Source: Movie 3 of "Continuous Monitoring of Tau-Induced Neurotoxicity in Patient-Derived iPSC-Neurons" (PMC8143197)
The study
The authors grow neurons from human iPSCs carrying a fluorescent tau repeat-domain reporter (TauRD-YFP, P301L), add brain lysate containing misfolded tau "seeds", and follow single neurons by live imaging to score reporter aggregation and survival. They compare a control line with a familial Alzheimer's line carrying PSEN1 L435F.

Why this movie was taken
It collects the first 100 neurons scored as dying in the PSEN1 L435F line, with or without reporter aggregates, pooled from four differentiations. It is a montage of 100 small tiles (10 by 10), each following one tracked neuron; neighbours and debris may also be visible. All received 10 µg of lysate from rTg4510 mice (P301L tau) within 2 h before imaging. Cyan is the TauRD reporter, which forms bright clumps if it aggregates. Red is NucSpot 650, a nuclear dye that is faint in living neurons and bright after membrane lysis. Epifluorescence, 10×, one image every 2 h; printed clock 0 to 166 h. Scale not stated.

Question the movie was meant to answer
In individual neurons, does the reporter aggregate, when and where, and how does this relate in time to cell death?

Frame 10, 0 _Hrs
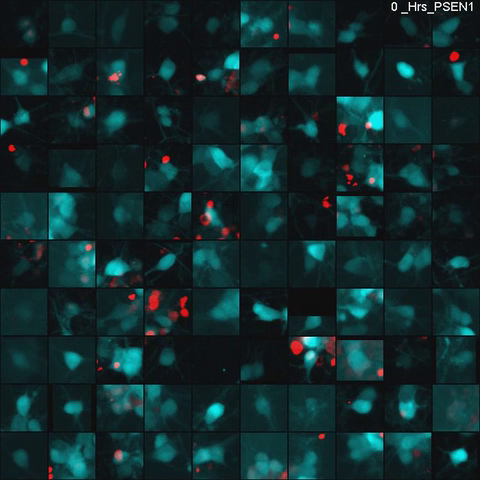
These human neurons carry a soluble fragment of tau, the microtubule-binding repeat domain with P301L, fused to YFP. Tau normally binds axonal microtubules and stays highly soluble, but the repeat domain contains the segments that stack into amyloid. Misfolded tau from the rTg4510 lysate, if a neuron takes it up and it reaches the cytosol, can template the reporter into the same fold, gathering diffuse protein into compact clumps. NucSpot gives the second readout, since it floods the nucleus once the membrane fails. The movie therefore asks whether clumping precedes death in each cell, though every neuron here was chosen because it later dies, so the montage cannot give a death rate.

Within about two hours of seeding, most tracked neurons look alive and unconverted: the reporter fills rounded or tapered cell bodies smoothly and, in some, runs into thin neurites, as expected of soluble protein. Its level varies widely between cells, which may matter because more substrate probably favours aggregation. I see no convincing aggregate in a cell body; one isolated speck in a nearly dark tile could be debris. Compact NucSpot-bright bodies beside many neurons are cells already dead, probably from culture stress, since they appear too early to blame on seeded aggregation.

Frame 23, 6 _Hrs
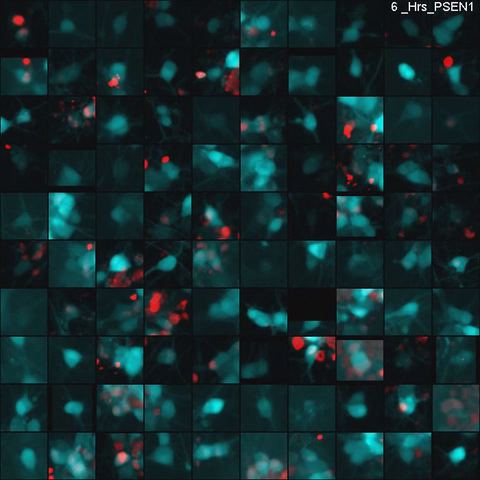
Seeding has not yet visibly converted the reporter: by 6 h, TauRD still fills most cell bodies smoothly, and no neuron shows a convincing new clump. That fits a lag in which seeds must be taken up, escape endosomes and template enough reporter to resolve at 10×, though small aggregates would be missed.

The membrane readout moves first. In the first tile, the upper of two dim cells loses its diffuse TauRD at about 4 h, and an intense NucSpot body takes its place and brightens by 6 h, as expected when a membrane fails and soluble protein leaks out. This cell is probably the tracked neuron. It dies with no resolvable aggregate, too early to blame easily on seeded conversion. Elsewhere, NucSpot rises more weakly in nuclei and neighbouring bodies in several clusters while the reporter is kept, so this is probably dye still loading, or overlap with dead cells, rather than completed death.

The isolated speck noted earlier was not an aggregate in the tracked neuron: by 2 h that tile shows a group of diffusely labelled cells, so its first view was probably misaligned.

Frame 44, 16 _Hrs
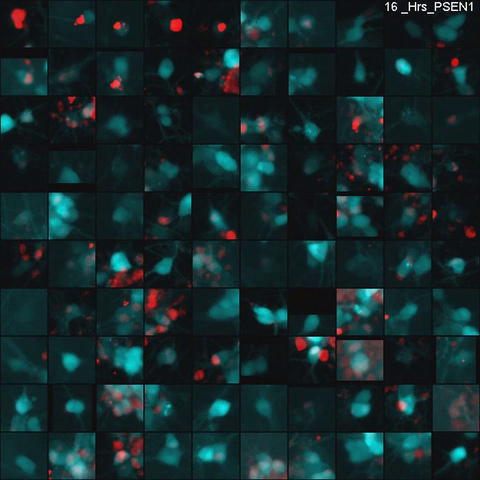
The first visible conversion of the reporter begins now, roughly 14 to 16 h after imaging started. In the third row, the process-bearing neuron seventh along held smooth TauRD until about 14 h, then developed several small bright foci in its soma; its neighbour two tiles to the right is speckled by 16 h, and a few neurons lower in the montage, including the fourth in the ninth row, have one or more compact specks. Local foci against a still-diffuse background fit templated nucleation at several cytosolic sites, though reporter gathered in vesicles could look similar. These neurons show no sign of lysis yet.

Death is already running separately. Along the top row, the second to fifth neurons gain intense, compact NucSpot nuclei between about 10 and 14 h. The fourth and fifth lose their diffuse reporter at the same step, as expected of leaking soluble protein, whereas the third leaves a dim, rounded remnant beside its nucleus, so leakage is not always immediate or complete. None showed a resolvable aggregate beforehand, so these deaths probably reflect baseline stress or aggregates too small to see. Together with the first tile's earlier lysis, their left-to-right sequence suggests tiles are ordered by death time. Many weakly stained neurons elsewhere keep their reporter, supporting dye loading or overlap.

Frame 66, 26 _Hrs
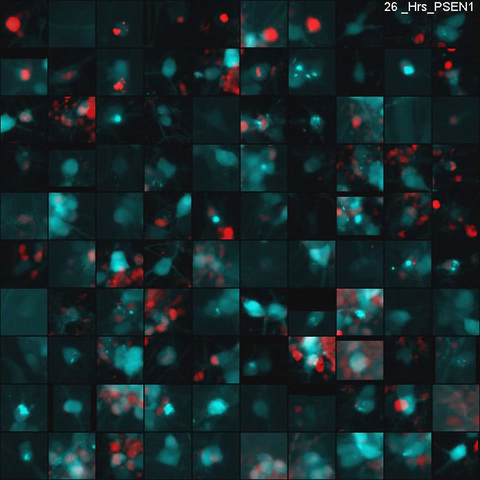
Seeded conversion now spreads through many neurons. In the second row, the seventh tile goes from smooth reporter to several bright foci between about 16 and 20 h, and these keep brightening. In the third tile of the third row and the fifth of the fifth row, a single dominant clump forms as the surrounding soma dims. That depletion suggests aggregates are recruiting the soluble TauRD pool, although cell shrinkage could add to it. Elsewhere, somata become speckled or gain a focus at staggered times, as expected if uptake, seed escape and reporter level vary between cells.

Most newly converted neurons show no NucSpot flooding, so visible aggregation does not mean immediate lysis. Meanwhile, the sixth and seventh top-row tiles gain intense NucSpot by 18–20 h without clear prior aggregates, again fitting the inferred ordering by death time.

Not every bright NucSpot body means death. In the ninth row's tenth tile, a straight NucSpot bar crosses a rounded, reporter-bearing cell at 20 h and is gone by 22 h; the second row's sixth shows a similar bar at 24–26 h. Both cells keep their reporter. The bars look like metaphase plates, so they are probably condensed chromosomes in residual dividing progenitors rather than neurons, or in cells re-entering the cycle.

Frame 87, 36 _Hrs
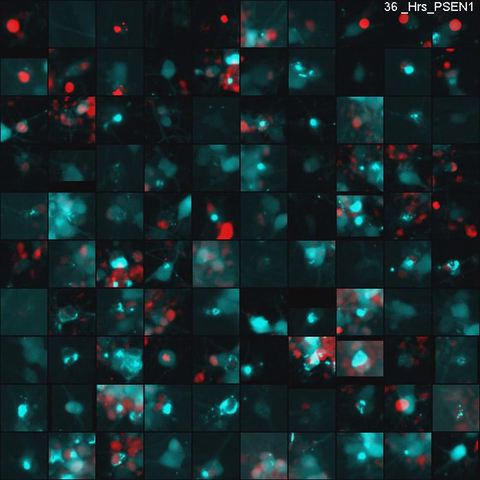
Seeded conversion now becomes the dominant process, and the aggregates mature. In the ninth row, the fifth neuron holds nearly smooth reporter at 26 h, turns coarse by 28 h, and by 30–36 h has a bright, strand-like ring around a dark centre with specks outside the soma. TauRD is probably assembling in perinuclear cytoplasm and proximal processes, with the nucleus spared. In the sixth row, the third neuron's reporter gathers into a dense clump around 30 h, while the fourth develops its first clear focus near a process base by about 34–36 h. The speckled seventh neuron of the third row compacts into one body, probably through aggregate consolidation plus soma shrinkage. These neurons still lack NucSpot flooding, so some clumps have already persisted for over ten hours without lysis.

Death advances to the last three top-row tiles at about 28–32 h. In the tenth, the clumps belong to the lower of two neurons, while the upper one, smooth until 30 h, is the one whose nucleus floods. The seventh tile's nucleus fades after about 28 h, so loss of NucSpot need not mean recovery; dead nuclei may degrade or detach.

In the eighth row's fourth tile, the cell is rounded from 28 to 36 h with a compact, lobed NucSpot body inside an intact ring of reporter. Retained reporter argues against lysis; the pattern resembles condensed mitotic chromatin held for several hours.

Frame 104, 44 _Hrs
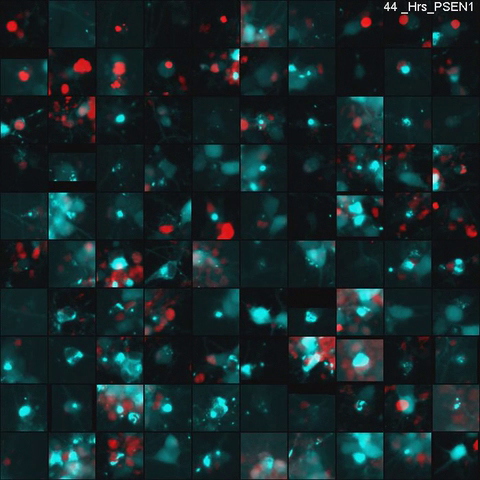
Seeded conversion keeps advancing, with diffuse TauRD giving way to compact deposits. The second neuron in the ninth row has smooth reporter at 36 h but a bright focus in a dim soma by 44 h, while the second in the fourth row becomes speckled. In the sixth row, the fourth neuron's single focus grows into a strand-like deposit that fills much of the soma. The ring in the ninth row's fifth neuron persists to about 42 h, then breaks into lumps by 44 h. The deposit may be collapsing as the cell rounds or remodels, since NucSpot does not flood it.

Death continues through a different set: the second to fourth tiles of the second row gain intense NucSpot between about 42 and 44 h. The third had smooth reporter beforehand, so visible aggregation is not required for lysis. The fourth gained two or three tiny specks in its soma only at 40–42 h, just before its nucleus flooded, so conversion and lysis can also fall close together.

In the eighth row's fourth tile, the compact NucSpot body disappears between 38 and 40 h as the cell puts out blebs and then loses its rounded form, keeping its reporter and becoming speckled by 42–44 h. The cell therefore did not lyse. It probably left a prolonged mitotic-like state without completing division, although a dead body drifting over it could look similar.

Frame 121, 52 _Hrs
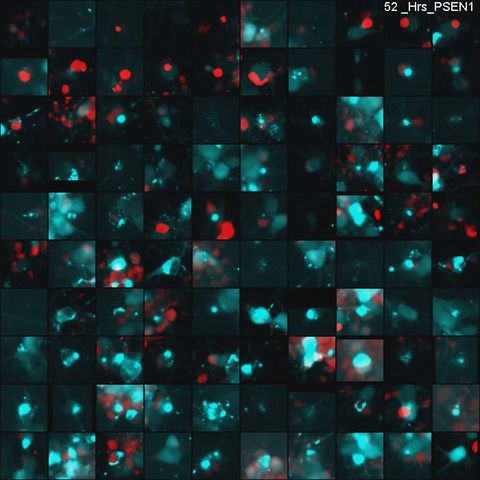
Aggregate remodelling now dominates, while death continues in neurons that still look unconverted. In the fifth row, the third neuron keeps one dominant TauRD clump to about 50 h, then scatters into many foci by 52 h; the ninth row's fifth deposit also spreads into lumps with outlying specks. Neither shows NucSpot flooding, so the deposits may be fragmenting or the soma and neurites breaking up before lysis. By contrast, the sixth row's fourth neuron keeps its strand-like deposit around a spared nucleus. Conversion still recruits cells: the eighth row's fourth neuron condenses from mostly diffuse to distinct foci by 50–52 h.

In the second row, the fifth and sixth neurons gain intense NucSpot by about 50 h, the sixth without a clear prior clump. In the third row, a faint NucSpot crescent appears against the third neuron's long-standing clump at 52 h. It is only about half as bright as flooded nuclei, so it is more likely a weakly stained nucleus, its own or a neighbour's, than completed lysis. The first tile's bright nucleus is gone, again consistent with dead nuclei degrading or detaching.

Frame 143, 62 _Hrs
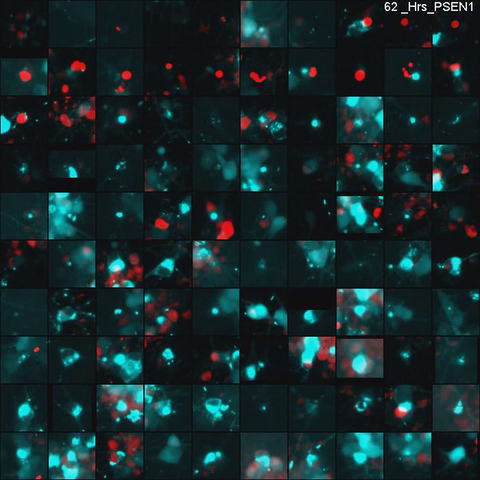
Death now reaches neurons that converted long before. In the second row, the seventh neuron, whose foci appeared at about 16–20 h, gains intense NucSpot beside its reporter around 54 h, and its speckles are reduced to one clump. Membrane failure thus followed visible aggregation by well over a day, and the surviving clump fits insoluble tau retained as soluble reporter leaks out. The ninth tile keeps a bright clump while NucSpot-positive fragments appear by 60 h, probably nuclear breakup, and the tenth's nucleus brightens beside its clump by 62 h. The eighth neuron lyses around 56 h without a clear prior aggregate, so both routes continue.

Living neurons keep remodelling deposits. The ninth row's fifth neuron rebuilds a ring around a dark centre by 54–56 h, and the fifth row's third gathers its foci into one clump, so their earlier scattering was not terminal breakup. The sixth row's fourth neuron thickens its deposit into a cap beside the spared nucleus. The faint NucSpot against the third row's third clump fades by 56 h and returns at 60 h, still faint and still cupped against the clump. That fits the neuron's own unlysed nucleus moving through focus, with the aggregate lying beside it.

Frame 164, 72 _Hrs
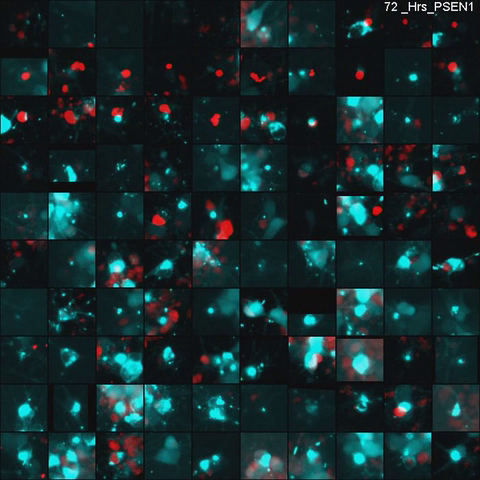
Membrane failure now reaches neurons with very different aggregation histories, which continues the inferred ordering by death time. In the third row, the first and second tiles hold strongly stained nuclei by 62–64 h, and the third, fourth, fifth and seventh neurons gain intense NucSpot at about 70–72 h. The seventh neuron, speckled by 16 h and later compacted, has NucSpot overlapping its surviving clump from about 70 h, more than two days after its first visible foci. The third kept a clump from about 20 h, and its nucleus floods at 72 h close to where faint NucSpot had lain, so that faint signal was probably its own nucleus before lysis. The fourth had formed its clump only in the last day or so, and the fifth held faint reporter with no more than tiny specks. Such varied delays argue against visible aggregation causing prompt lysis, but do not show whether it raises later risk.

In the second row's ninth tile, nuclear fragments vanish by about 68 h while the clump persists, as expected if insoluble tau outlasts the nucleus.

Conversion also still recruits neurons: the seventh row's tenth goes from smooth reporter to coarse foci. The ninth row's fifth ring breaks into lumps again; NucSpot-bright bodies appear only transiently there, probably passing debris.

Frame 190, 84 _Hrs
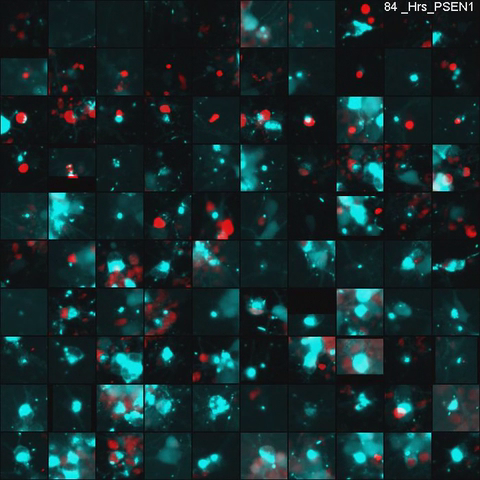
Membrane failure now completes the third row and enters the fourth, still following the inferred order of death. In the third row, NucSpot brightens in the eighth and ninth neurons by about 76–78 h and in the tenth by about 80 h; the ninth's compact TauRD clump persists just outside the stained nucleus, so the aggregate is probably cytoplasmic or in a proximal process. The fourth row's first nucleus floods around 82 h. Its second neuron changes abruptly by 84 h, its elongated reporter mass collapsing into fragments overlapping NucSpot, consistent with lysis and soma breakup.

Dead nuclei meanwhile decay: several in the second row shrink and dim, and the sixth breaks into small pieces, while the ninth's clump remains.

The seventh row's second neuron breaks the order. It held a reporter ring around a dark nuclear space and specks along its neurites, then NucSpot abruptly fills that space at 76 h; by 80 h the ring has packed into a body pressed against the stained nucleus. That fits loss of its own nuclear or membrane barrier as the deposit compacts, although a dead cell lying over it is not excluded. Remodelling continues without clear lysis elsewhere: the seventh row's tenth neuron packs its coarse foci into one body, and the ninth row's fifth deposit becomes a dense lobed cluster.

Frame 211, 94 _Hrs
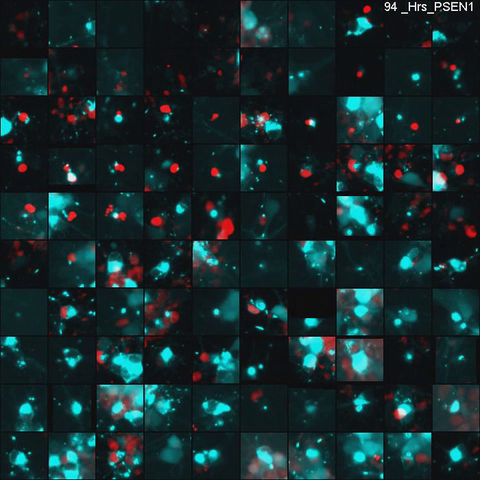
Lysis now sweeps through the rest of the fourth row and into the fifth, broadly in the inferred order of death, and many of these neurons already held aggregates. In the fourth row, NucSpot floods the third neuron's nucleus by 86 h beside its cluster of foci, the fourth's and sixth's by about 90 h, the fifth's by 92 h and the seventh's by 94 h.

The fifth row's third neuron is the clearest case. It turned speckled at about 34–36 h, then scattered and regathered its deposit before settling to one small body; by 94 h several NucSpot-bright pieces surround it. This suggests nuclear fragmentation more than two days after visible aggregation. In the second tile beside it, a NucSpot-bright nucleus appears at about 92 h at the margin of a broad reporter mass. The mass itself is not lost, so most of it probably belongs to unlysed neighbours.

Deposits in unlysed neurons still change shape: the ninth row's fifth reopens around a dark, probably nuclear, space, and the sixth row's third keeps a cap beside its outlined nucleus. Dead second-row nuclei keep shrinking and dimming.

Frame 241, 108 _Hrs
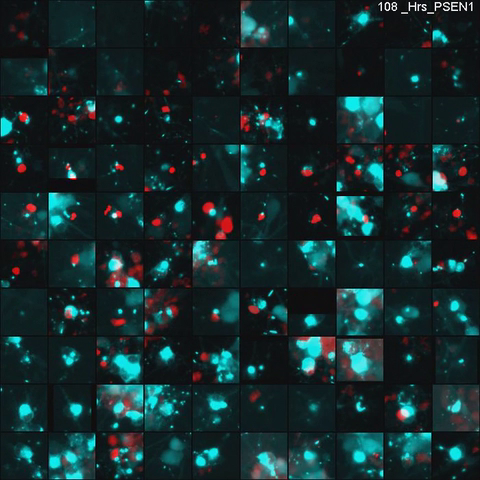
Lysis now finishes sweeping the fifth row and reaches the sixth, still in the inferred order of death, through both routes. In the fifth row, the seventh neuron held only faint, diffuse TauRD, then its nucleus floods with NucSpot by 96 h. The eighth follows by 98 h and the ninth and tenth by about 102 h; the tenth's dim, smooth reporter is lost, leaving only tiny specks. Low-reporter cells thus still die without a resolvable soma aggregate, although small or dim ones could be missed. The sixth row's first nucleus floods by 106 h.

Aggregates outlast nuclei: in the third row, the third and seventh clumps remain after their NucSpot signal disappears, as expected of insoluble tau.

Unlysed neurons keep packing their deposits. The ninth row's eighth neuron's irregular mass splits at about 98 h, and the piece that stays curves into a crescent by about 104–106 h, possibly around its nucleus, while the fifth closes its dark space again. The sixth row's third cap rounds up and loses the nuclear outline, perhaps as the soma collapses before lysis.

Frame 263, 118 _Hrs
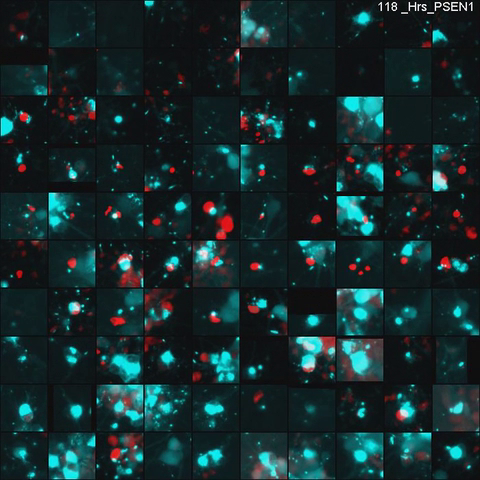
Lysis now sweeps the sixth row, and it includes neurons that carried large aggregates for days. The third neuron, clumped since about 30 h, gains NucSpot over its deposit by 110 h. This supports the earlier suspicion that its rounding was collapse before lysis, about 80 h after visible conversion. The fourth, first focal at 34–36 h, floods by about 114 h, and both clumps remain, as expected of insoluble tau. NucSpot reaches the fifth and seventh by 112 h and the ninth by 118 h.

The sixth and eighth neurons show only a small TauRD speck at 108 h, then break into several NucSpot-bright pieces by 112 h. The sixth's regather into one body while the eighth's stay separate, which suggests apoptosis-like nuclear fragmentation, though dye alone cannot prove the pathway.

Neurons later in the order keep rearranging deposits without clear lysis: the ninth row's eighth crescent breaks into lumps, and the eighth row's second cluster separates. Aggregation therefore remains compatible with prolonged survival.

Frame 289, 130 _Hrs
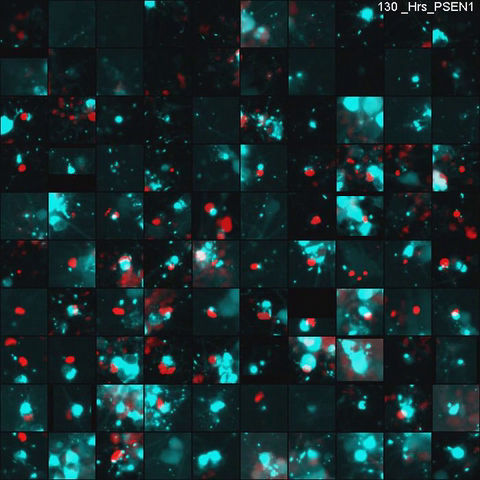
Lysis now finishes the seventh row and enters the eighth, still in the inferred order of death. In the seventh row, the first neuron's nucleus floods by 120 h with almost no visible reporter left, the seventh and eighth gain NucSpot beside their clumps by about 126 h, and the tenth follows by about 128 h, over two days after its coarse foci appeared. In the eighth row, the first four gain bright NucSpot by 130 h; the fourth, focal since 50–52 h, now has several stained lobes beside its clump, probably a fragmenting nucleus.

The seventh row's ninth tile cannot be read the same way. Two NucSpot-positive nuclei appear there at 126 h, but the view recentres by about half a tile at that step: the two reporter-bearing bodies move to and beyond its edge rather than vanishing. Neither their lysis nor their reporter loss is therefore shown, and the stained nuclei may have been outside the earlier view.

The fourth row's third nucleus disappears while its foci remain. In the ninth row, the eighth neuron's lumps re-form a crescent and the fifth's deposit compacts, without clear lysis.

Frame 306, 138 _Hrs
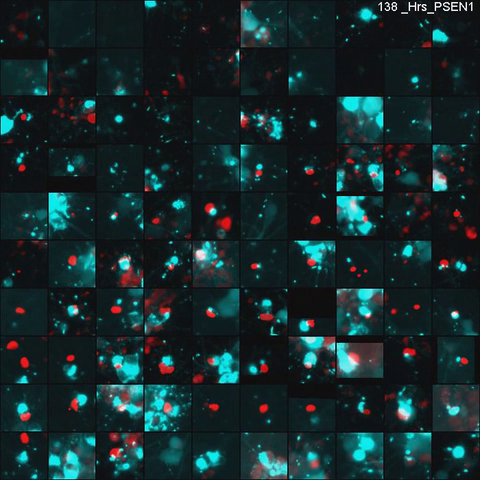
Lysis now finishes the eighth row and runs through most of the ninth, broadly in the inferred order of death. In the eighth row, NucSpot floods the sixth neuron by 132 h beside a persisting clump, the eighth by 134 h, and the ninth and tenth by 136 h. In the ninth row, the second gains a stained nucleus beside its large clump by 136 h, and the seventh, with only faint, diffuse TauRD, floods by 138 h, its dim reporter still visible nearby. The eighth gains a stained nucleus against its surviving crescent by 138 h.

The ninth row's fifth neuron cannot be followed through its death. Its large, repeatedly reshaped deposit is present at 132 h, and at 134 h the tile shows a NucSpot-bright nucleus instead. The surrounding specks change at the same step too, so the view has probably moved to another place; whether the deposit dissolved, detached or simply left the view is unknown.

Elsewhere aggregates outlast nuclei: the fifth row's third clump remains as its NucSpot-positive pieces largely disappear.

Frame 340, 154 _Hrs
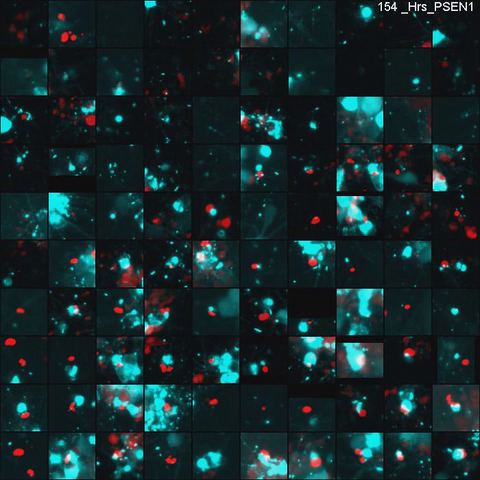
Lysis now runs through the end of the inferred death order, again by both routes. In the ninth row, the tenth neuron gains a curved NucSpot-bright nucleus by 140 h, pressed against a TauRD clump that persists to 154 h, as expected of insoluble tau in perinuclear cytoplasm. In the tenth row, the fourth neuron still has only smooth, dim reporter at 140 h; at 142 h stained fragments appear in it, and by 144–146 h its reporter has gone and a lobed nucleus is stained, fitting leakage of soluble protein without a resolvable aggregate. By contrast, the eighth gains NucSpot against its rounded reporter body at 144 h, the ninth a stained nucleus by a small clump at about 146 h, and the tenth keeps a bright clump overlapping NucSpot from 140 h. The first tile's reporter mass gives way to stained nuclei at 140 h, but its surroundings change too, so the view probably shifted. The fifth, with two reporter masses, is not clearly lysed.

Dead nuclei decay faster than aggregates: the ninth row's sixth nucleus shrinks steadily from about 138 h to a small dot at 154 h, while clumps in the fourth row's first and seventh row's tenth neurons outlast their NucSpot signal. NucSpot-bright bodies appearing late in the top row's second tile are probably dead neighbours or drifting debris, since its tracked neuron died long ago.

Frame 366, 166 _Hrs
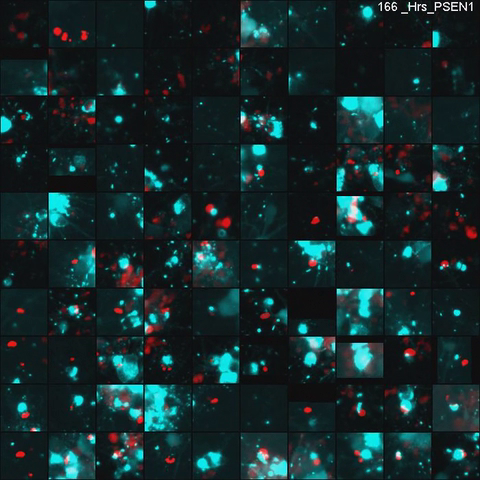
Post-mortem decay now dominates, because the inferred order of death has run out and I see no convincing new lysis in a tracked neuron. That ending is set by selection of the first 100 deaths, not by death stopping in the culture. Dead nuclei lose NucSpot while tau deposits stay. In the sixth row, the eighth neuron's nucleus shrinks steadily until it is gone by 166 h, with its reporter speck left behind. The fourth row's seventh nucleus fades almost completely by about 164 h, and the ninth row's tenth nearly loses its curved nucleus while its clump remains. DNA is probably degraded or shed, whereas assembled TauRD resists clearance. In the seventh row's ninth tile, two reporter-bearing bodies come back into view after about 160 h as the view shifts, in nearly the same arrangement as the pair last seen at 124 h. They are probably the same bodies, persisting outside the view.

The tenth row's fifth neuron still shows no clear NucSpot flooding, so its death is not evident here.

Overall, some neurons carried aggregates for days before lysis and others died without a resolvable one. Without survivors or controls, this montage cannot show whether aggregation raises death risk.

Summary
These human neurons express a soluble tau repeat-domain reporter that misfolded tau seeds can template into assemblies. At 0 h TauRD filled most somata smoothly, as soluble protein should. The first visible foci appeared at about 14–16 h, probably after a lag for uptake, cytosolic escape and growth to a resolvable size. Conversion spread through many neurons by 36 h and still recruited some at 50–72 h. Several somata dimmed as clumps brightened, suggesting recruitment of the diffuse pool. Deposits kept changing between specks, rings, crescents and compact bodies.

Lysis, read by NucSpot flooding, began at about 4 h in the first tile and 10–14 h in the next four, in neurons without resolvable aggregates, then moved through the montage in apparent order of death until about 146 h. Many later-dying neurons had carried deposits for one to three days or more. After lysis, diffuse reporter usually dimmed or was lost and nuclei faded over many hours, whereas most clumps that could be followed persisted, as expected of insoluble tau.

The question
The movie answers this partly. Many neurons aggregate the reporter, mostly from about 14 to 44 h, in the soma, often beside or around the nucleus or near a process base (36 and 72 h frames). Aggregation often precedes lysis by a long delay: about 54 h in the third row's seventh neuron, 58 h in the fifth row's third and 80 h in the sixth row's third. Others die without a resolvable aggregate, including the early top-row deaths, the fifth row's tenth (smooth to 100 h, lysed by 102 h) and the tenth row's fourth (smooth at 140 h, lysed by 144 h). Visible aggregation is therefore neither required for death nor promptly lethal. Whether it raises risk is unanswered: all cells were chosen for dying, the first-100 rule sets when the deaths end, later deaths allow more time to aggregate, and survivors, unseeded cells and the control line are absent.

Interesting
1. Deposits remodel in living neurons. The ninth row's fifth repeatedly opened and closed a ring around a dark centre. This could reflect cytoskeletal transport, clearance attempts or soma movement. I am confident of the shape changes, not the cause. Confocal imaging with nuclear and aggresome markers, with and without microtubule depolymerisation, would test it.

2. NucSpot can brighten without lysis. Rounded, reporter-keeping cells showed compact bars or lobed bodies that later disappeared (ninth row's tenth at 20 h, second row's sixth at 24–26 h, eighth row's fourth at 28–38 h), and the cells carried on. They look like condensed mitotic chromosomes, so a few tracked cells may be progenitors or cells re-entering the cycle. Confidence is good for the transient signal and moderate for mitosis. Phospho-histone H3 and neuronal-marker staining would test it; lysis should be scored from NucSpot and reporter loss together.

3. Reporter specks scatter around dead neurons and persist to 166 h. They could be neuritic remnants or released assemblies able to seed neighbours; in other work, seeded mouse neurons released small tau assemblies into the medium (PMC7614924). Confidence is low, since living neurites may contribute. Conditioned-medium transfer to unseeded reporter neurons, with and without tau immunodepletion, would test seeding.

